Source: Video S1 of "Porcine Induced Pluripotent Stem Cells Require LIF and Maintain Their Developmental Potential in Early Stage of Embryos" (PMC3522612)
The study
The authors reprogram fibroblasts from a 35-day pig fetus into induced pluripotent stem (piPS) cells with retroviruses carrying mouse Oct4, Sox2, Klf4 and c-Myc. They then examine the cells' morphology, marker expression, culture-factor requirements and developmental potential.

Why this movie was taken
It is part of the basic characterisation of the lines. Cells of line PS24 were treated with 0.05% trypsin (5 min in the methods), seeded on a 35 mm plate with a mouse embryonic fibroblast feeder layer, kept at 38.5°C and 5% CO2 for 24 hours, then moved to a Leica AF6000 live-cell system. Single panel, greyscale transmitted light (appears to be phase contrast), no fluorescent marker. The printed clock runs from 0 to 23,880 s (about 6 h 38 min) over 399 frames, which is about 1 min per frame; the text says 2 min intervals, so the interval is unsure. The caption gives a 50 µm scale bar, but none is visible in the frames supplied.

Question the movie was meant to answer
How do dissociated piPS cells behave over several hours in culture after seeding?

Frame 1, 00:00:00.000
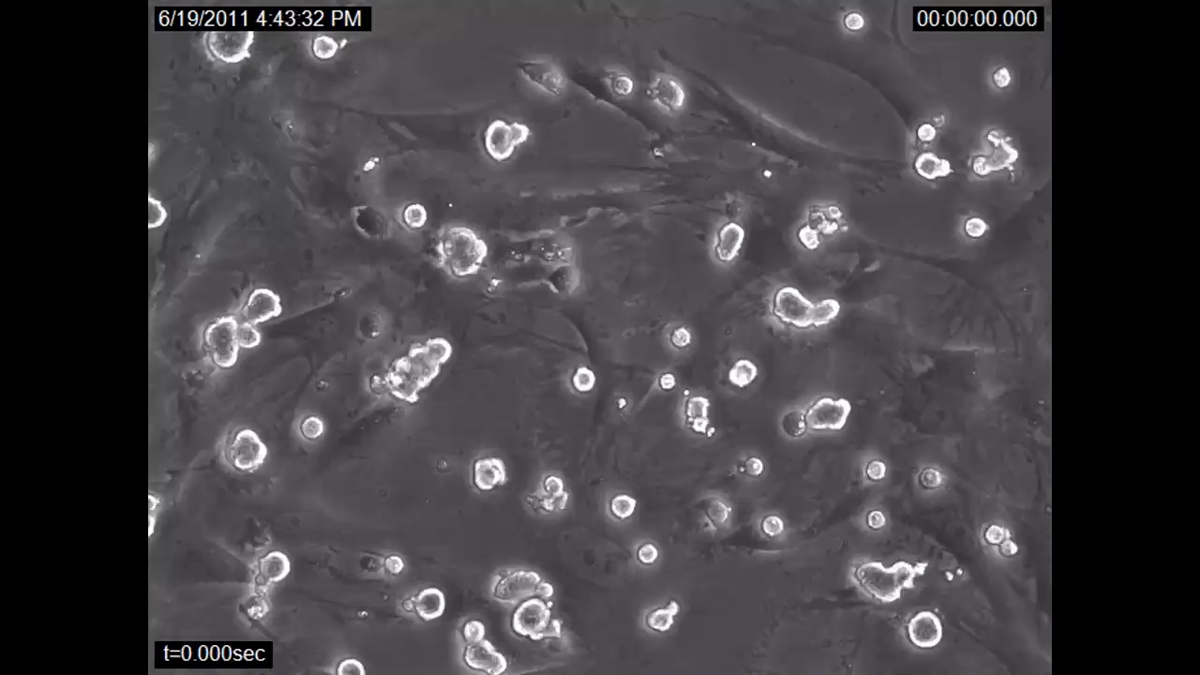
Pluripotent cells grow as tight epithelial-like colonies, generally held together by E-cadherin junctions tied to cortical actomyosin and anchored to matrix through integrins. Trypsin cuts many of these surface proteins, so the cells come apart and round up, and each must rebuild its adhesions. The mouse fibroblast feeders, seen as broad, thin, spread cells with faint long edges beneath, provide matrix and secreted factors. The movie tests whether dissociated piPS cells stay single, find one another, divide or die; in human pluripotent cells, loss of neighbours can trigger actomyosin-driven blebbing and apoptosis.

About 24 hours after seeding, the piPS population is mixed. Many cells are still solitary, round and strongly refractile, so they are thick and little spread on the feeders. Others sit in small clusters, several with smooth, continuous outlines and indistinct internal borders, such as the bent, two-lobed one in the close-up. That suggests strong cell–cell adhesion, with cortical tension rounding the group. One still frame cannot tell whether these clusters re-aggregated, grew by division or survived trypsin as clumps. Granular, fragmented bodies beside some cells and clusters are probably blebbing or dying cells, suggesting that not every cell tolerated dissociation.

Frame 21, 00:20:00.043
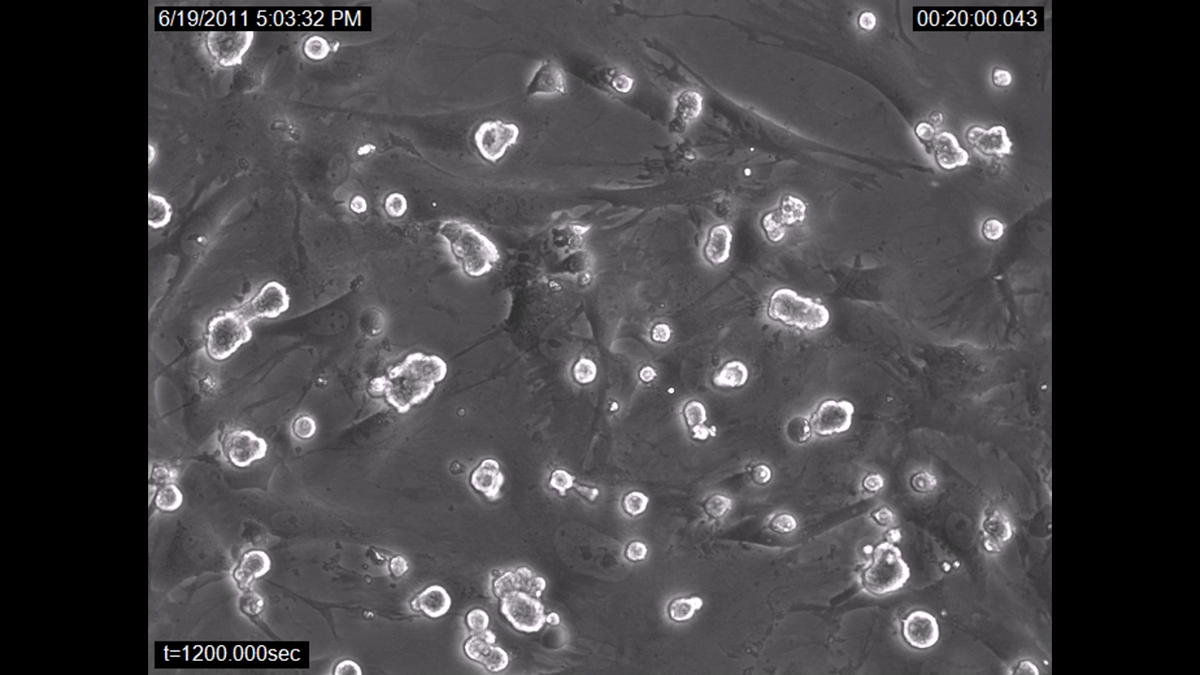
The small piPS groups are compacting: neighbouring cells are enlarging their shared contacts and pulling into smoother, shorter outlines. The bent two-lobed cluster straightens and loses its notch, with most of the change in the first 10 minutes. In the three-lobed group at the left, the small middle lobe is absorbed, leaving two bodies joined by a neck, and the ragged cluster at lower right rounds up. Reshaping this fast points to mechanics rather than growth: probably adhesion, likely through E-cadherin, widens contacts while actomyosin tension minimises free surface.

Most singles stay round and shift only slightly, with little spreading. One irregular, lobed body becomes a smooth round cell with a narrow-necked protrusion. So at least some of the fragmented-looking objects I called blebbing or dying are living cells with an active cortex; lobes alone do not show death. I see no clear division. Feeder detail sharpens partly through focus, so it is weak evidence of spreading.

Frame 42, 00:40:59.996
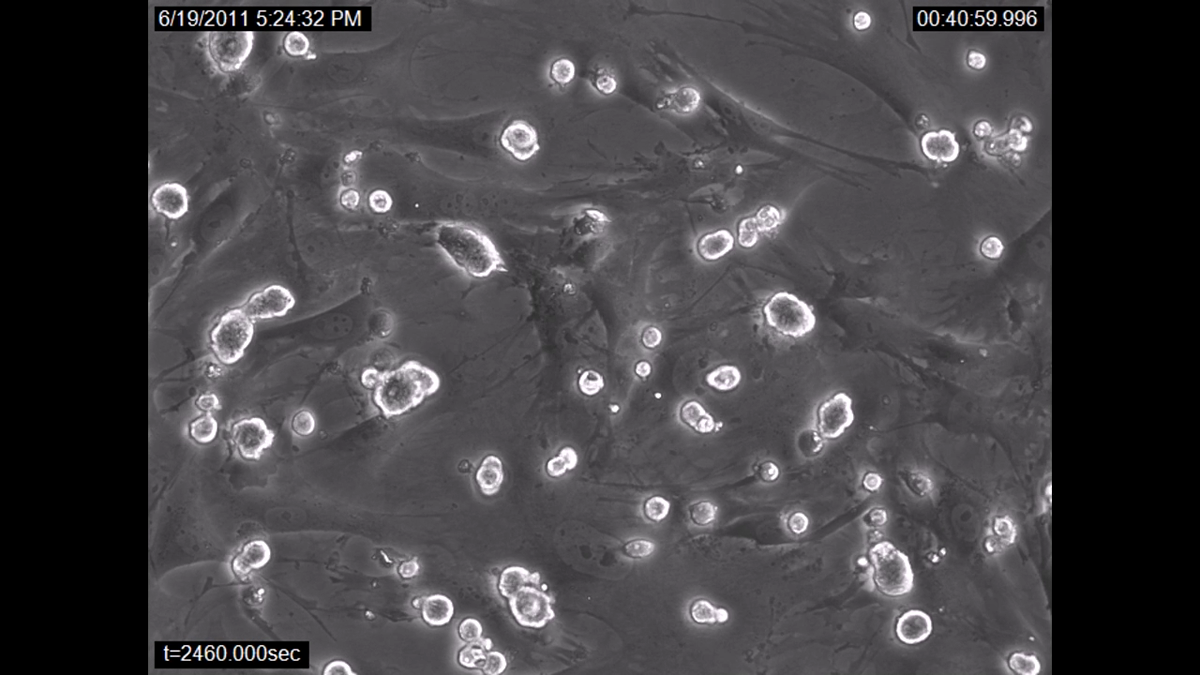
The piPS groups keep compacting, and the contacts now rearrange in bursts. The elongated cluster right of centre keeps its oblong form until about 30 minutes, then shortens into a smooth oval by 38, as if a slow contact expansion passed a tipping point and cortical tension then pulled the group round. Nearby, a compact group and a lobed pair close their gap until they nearly touch, so clustering may also proceed by encounter.

The cell with the narrow-necked protrusion draws it in within about 10 minutes and becomes a two-bodied doublet. The "protrusion" in my last note may therefore have been a second, tethered cell; late cytokinesis is possible, but I saw no mitosis beforehand. Not everything coheres: an upper-right group breaks into loosely spaced bodies, consistent with weak adhesion or death. A dark, angular, spread cell near the top turns round and refractile within minutes, having released its attachments; mitotic entry is only one explanation.

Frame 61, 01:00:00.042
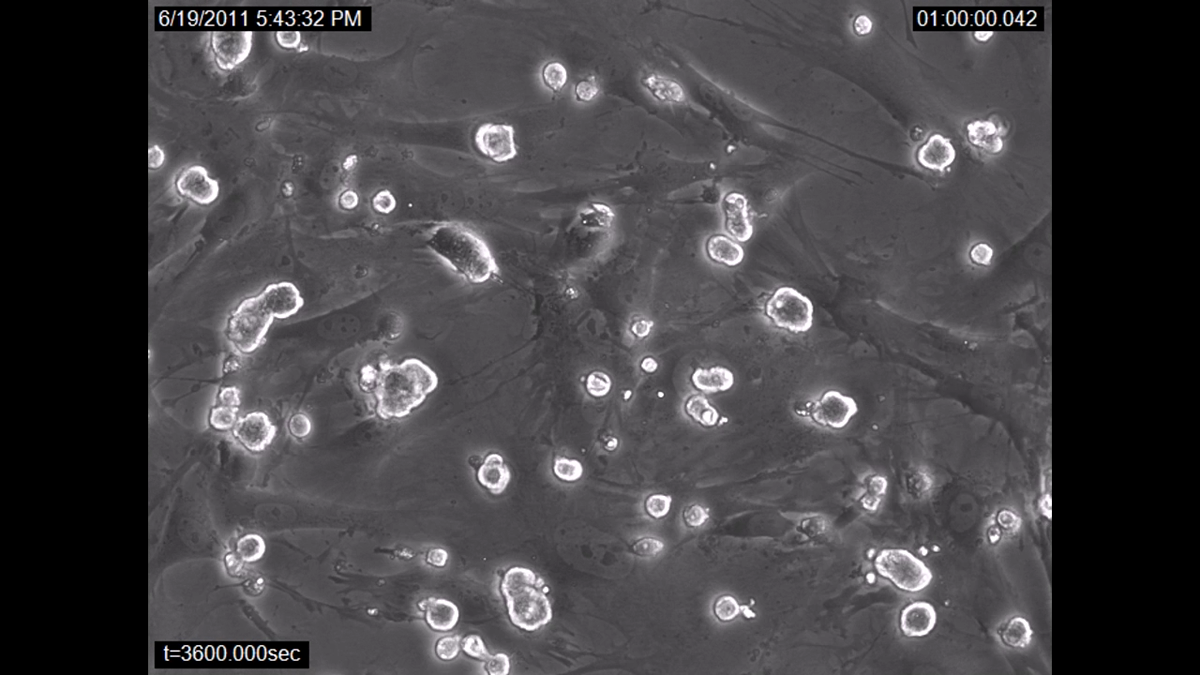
The piPS cells are now assembling groups by encounter as well as compacting the ones they have. The lobed pair right of centre swings upright and docks end-on against its oval neighbour by about 54 minutes. At lower left a small chain meets a compact group, and at lower right two singles come together. Short protrusions, cortical motility or shifting feeders could bring them together; the frames cannot say which.

Adhesion then appears to take over: the narrow-necked doublet pulls into one compact body within about 15 minutes, and the lower-centre pair gains a smoother shared outline. The scattered upper-right group also re-gathers, so its loosening was not lasting dispersal, as I had suggested.

Attachment is less secure. One single flattens, then shrinks back round and irregular; another at lower right flattens and loses refractility, by spreading or possibly dying. A pointed cell body rounds, then becomes two-lobed by 57 minutes: possibly division, but a turning doublet would look similar.

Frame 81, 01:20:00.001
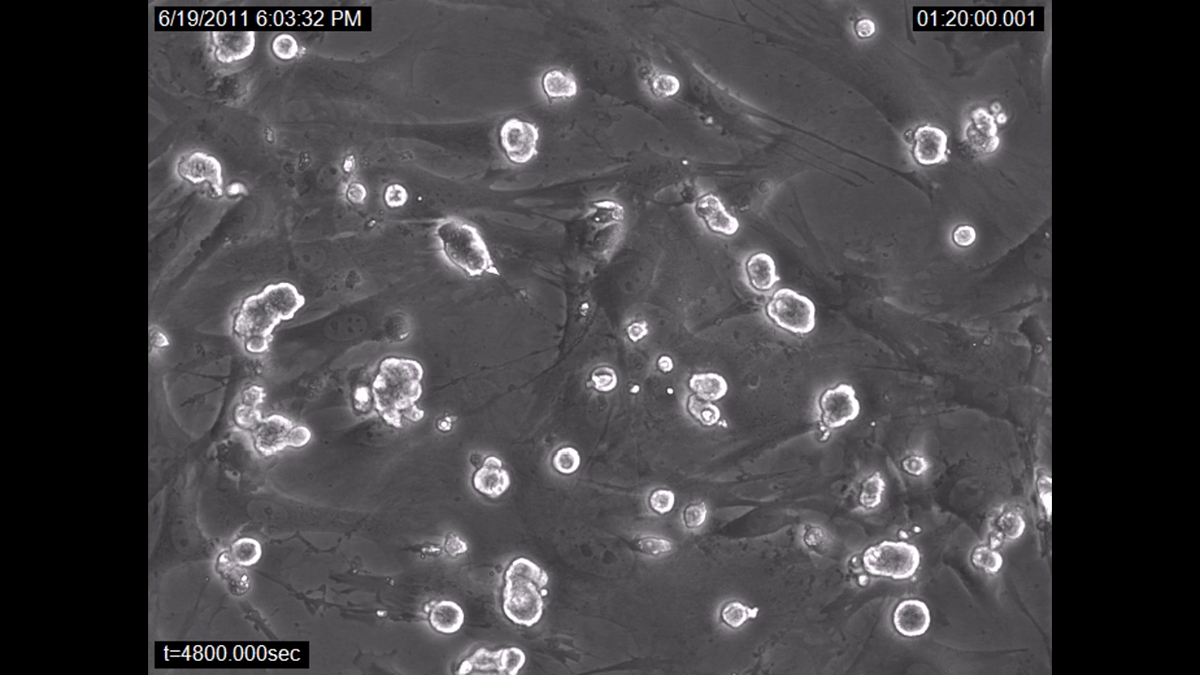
The piPS cells are still collecting neighbours, but new contacts are proving reversible. The oval group I described as docked end-on leaves its lobed partner between about 73 and 77 minutes and lies against a larger group by 80, so touching came before secure adhesion, at least there. Other encounters hold so far: two singles near the top merge outlines, a round cell joins the lower-left compact group, and three bodies gather at the bottom edge. One lower-right single crosses several cell widths to a doublet, too far for passive settling alone; crawling or feeder movement could carry it.

Compaction also runs both ways. The bent left cluster loses most of its neck by 70 minutes, then a rounded lobe bulges from its lower end, while the large cluster beside it turns knobbly and ragged. Cortical blebbing, cells loosening, or early death could explain this. A slightly two-lobed single becomes one smooth sphere, so two lobes alone do not indicate division.

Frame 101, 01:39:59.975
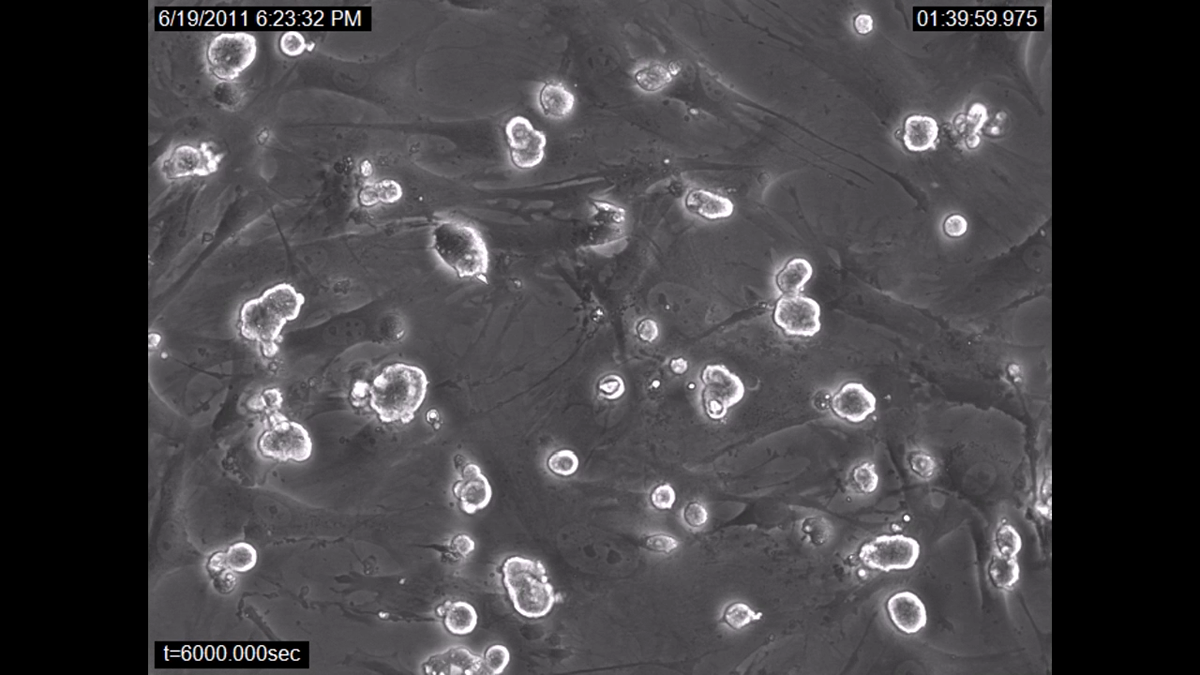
The piPS groups are recovering compaction and adding neighbours, while a few shed material. The large left cluster I called knobbly and ragged draws its lobes back into a smooth, round body by about 90 minutes, so its loosening was temporary and not early death of the whole group; probably fluctuating cortical tension, with adhesion intact. Near the centre, two stacked bodies merge into one outline within about 10 minutes, though a small refractile cell stays distinct at the lower end.

Two upper-left singles close their gap and touch by about 97 minutes. The relocated oval group keeps its new partner, but their junction stays narrow, so holding on does not guarantee rapid compaction.

Other cells diverge: a group near the top becomes two-lobed, while a cell beside it flattens and loses refractility, consistent with spreading. The upper-left edge cluster and the upper-right group fragment into small bodies, probably blebbing or dying. One large round body at lower right becomes oval, but without a furrow this is not evidence of division.

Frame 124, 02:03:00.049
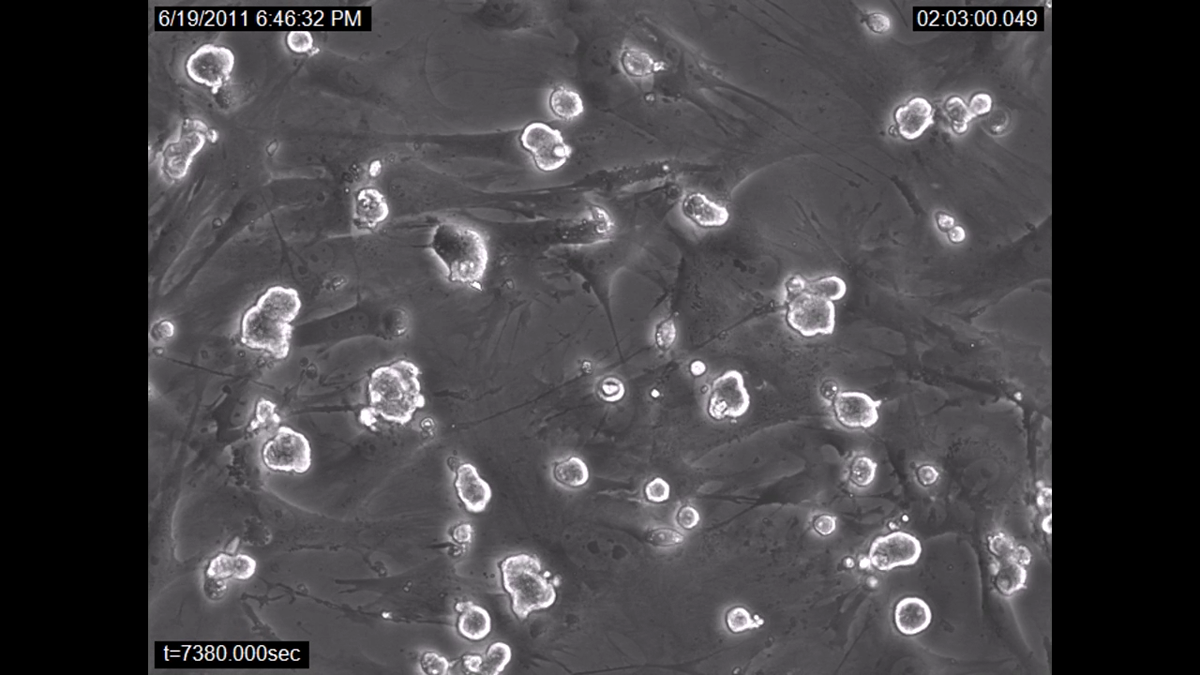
The piPS population is dividing as well as gathering: a solitary round cell at right goes through what looks like a complete cytokinesis. It is a smooth sphere until 1:52, elongates at 1:53, pinches on both sides at its middle at 1:54, and is two similar-sized bodies by 1:55. They draw almost a parent diameter apart by 1:58, then lean back together by about 2:01. That symmetry and speed fit mitotic rounding and a closing contractile ring far better than blebbing, although chromosomes cannot be seen.

Elsewhere, touching contacts become broad adhesions. The relocated oval group's narrow junction widens within about 8 minutes, so the slow compaction I noted was only a delay; by 2:03 it lies across its partner.

A central single elongates after about 1:55 into a pointed, less refractile spindle, probably gaining traction on matrix or a feeder. A flattened lower-right cell instead re-rounds, so attachment remains reversible.

Surface tension still fluctuates: the large left cluster turns knobbly again, and the right-edge pair breaks into several lobes, by blebbing, loosening or early death.

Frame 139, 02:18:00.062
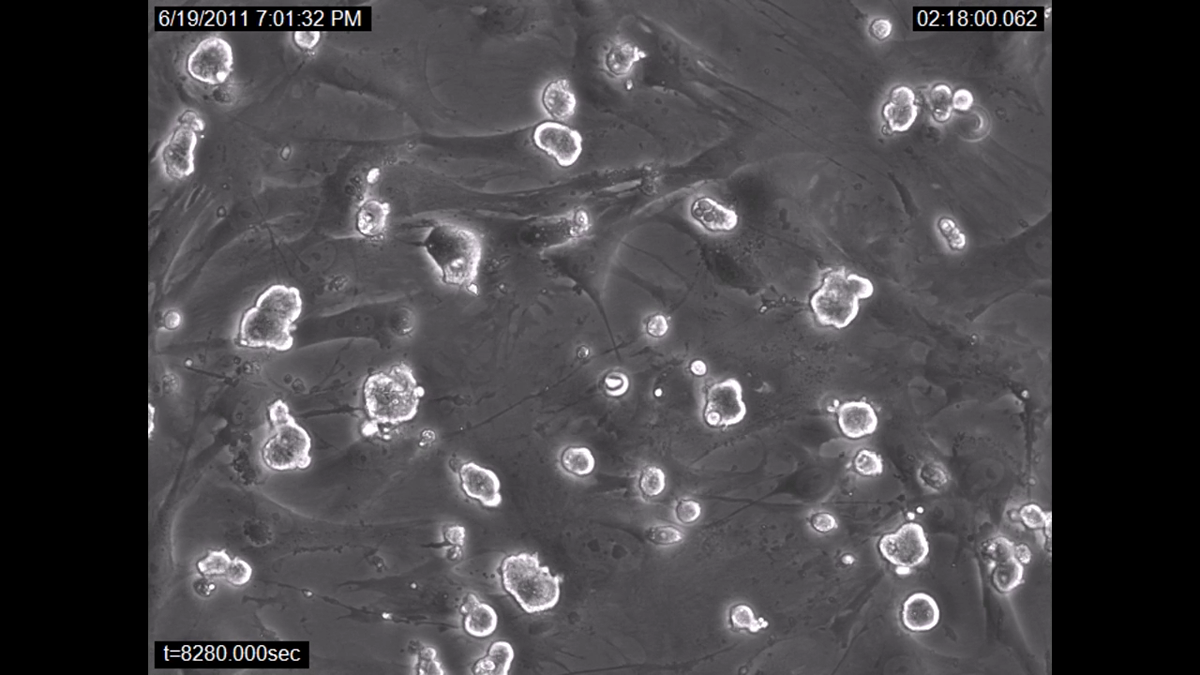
The piPS groups are absorbing attached neighbours while the feeder layer shifts beneath them. The relocated oval group shrinks to a shoulder on its partner, and the small round body beside it largely merges into the outline by 2:16, so contacts keep widening, probably as adhesion outcompetes free-surface tension. At lower left, a small ragged body draws against the compact group and becomes its tip, and the two-lobed group near the top smooths into an oval as the round cell above comes to touch it.

The central spindle rounds up by about 2:10, so the traction I proposed was brief. A broad feeder withdraws its edge from beside that cell, continuing past 2:16, and may have removed its foothold or tugged nearby cells; active de-adhesion is equally possible. Feeder motion is therefore a credible contributor to encounters.

At right, the two daughter cells stay in contact but turn lobed, into a short chain of perhaps three bodies, so one or both are probably blebbing after division. A single below them flattens and turns granular: spreading or dying.

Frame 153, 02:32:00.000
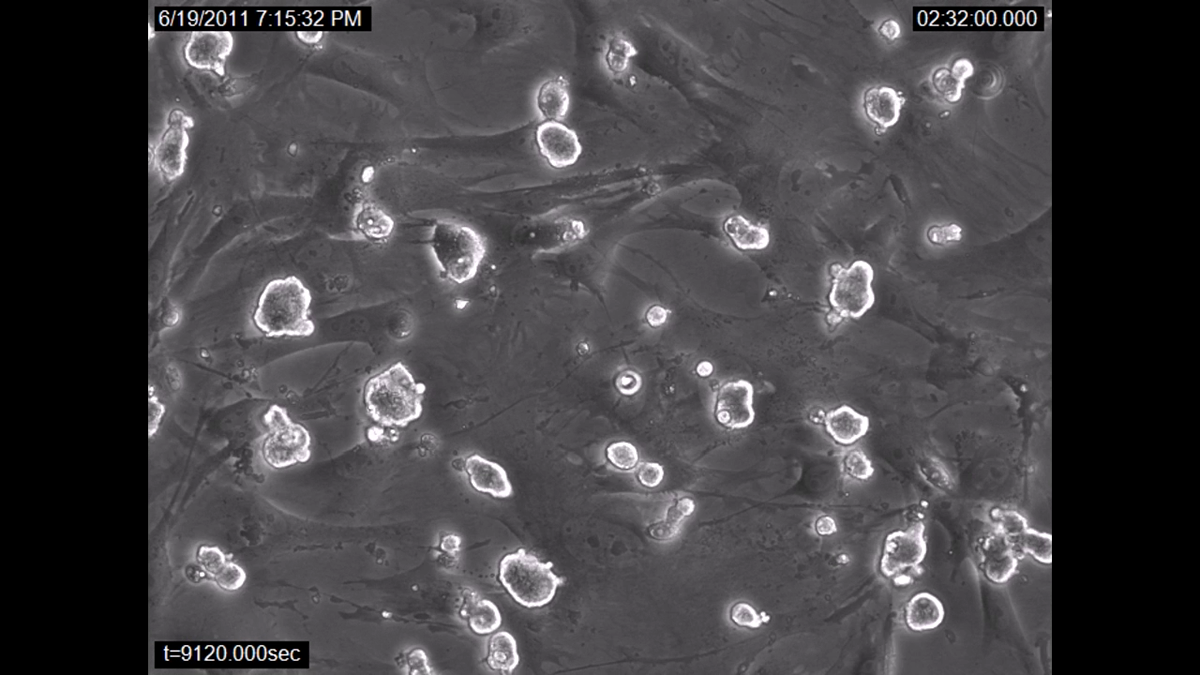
The piPS groups are finishing several slow mergers, and a second solitary cell probably divides. Below the centre, a smooth round cell elongates at 2:21 and by 2:23 is two similar-sized bodies meeting at a cleft. One stays refractile while the other dims and flattens; by 2:32 both lie in an elongated body with their already flattened neighbour. The sequence resembles the earlier division at right, but the unequal halves leave blebbing possible.

The relocated oval group loses its shoulder by about 2:25, and the pair becomes one blocky body. Small bodies then bulge from its lower and upper left, so contact widening and local blebbing or loosening can occur in the same group. The bent left cluster also fills its notch, leaving a small lower lobe.

Two round singles below the centre close a wide gap over about 12 minutes and touch by 2:30–2:32; they remain separate outlines.

The dark feeder between two right-hand groups narrows to a thread by about 2:23, while the group at its margin shifts rightward. This supports feeder traction, though cell crawling remains possible. The daughter pair at right turns but stays a short chain.

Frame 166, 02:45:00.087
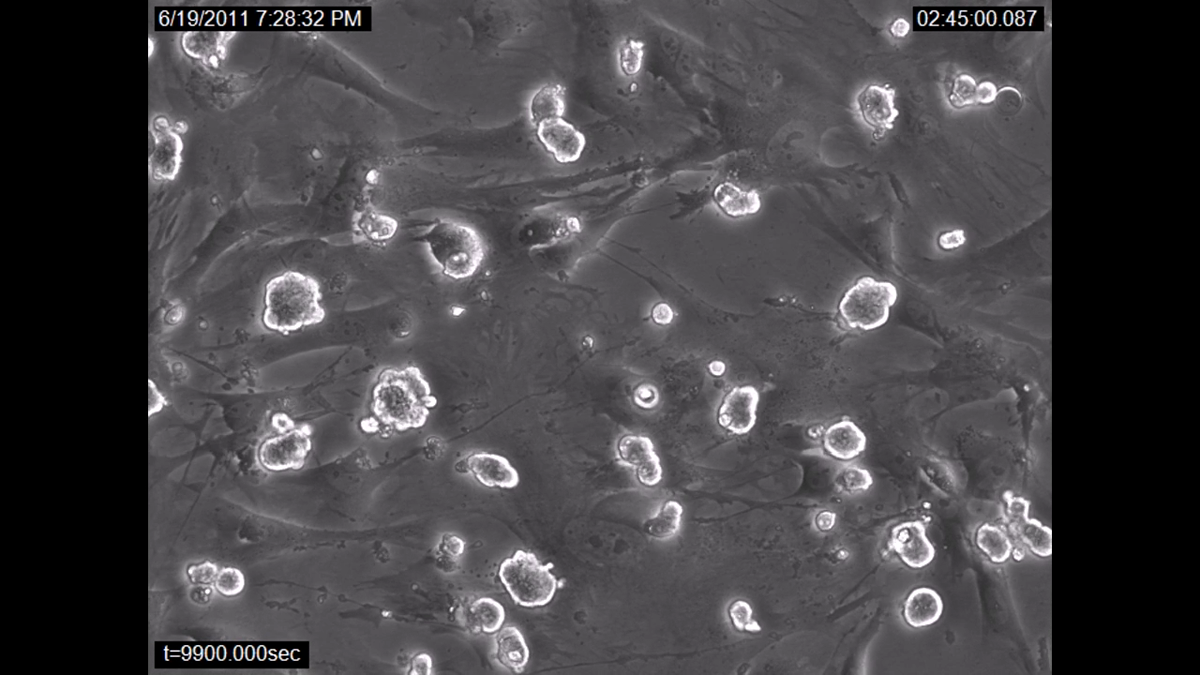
The piPS cells keep turning touches into broad contacts. The two singles below the centre, which only touched at 2:32, flatten against each other and form one two-lobed body by about 2:43, so adhesion here followed encounter within roughly 10 minutes. The merged group at right draws in most of its bulges by 2:45, so these were temporary, probably blebs or loosely held cells.

The feeder layer also carries cells. Between 2:38 and 2:39 the feeder sheet spanning two right-hand groups snaps back and bares the gap. The upper group jumps more than its own width within that minute, then drifts partly back, while the lower group shifts less and the opposite way. Stored tension released by a detaching feeder explains this far better than crawling, and it is the strongest evidence yet for feeder traction.

The elongated body below the centre shortens and regains refractility, so its flattening was brief. The daughter pair at right also pulls into a compact body, so reunited sisters can come to look like a single cell.

Cohesion fails elsewhere: the right-edge group opens a gap between its members, and the large left cluster grows rounded marginal lobes, through blebbing or loosening.

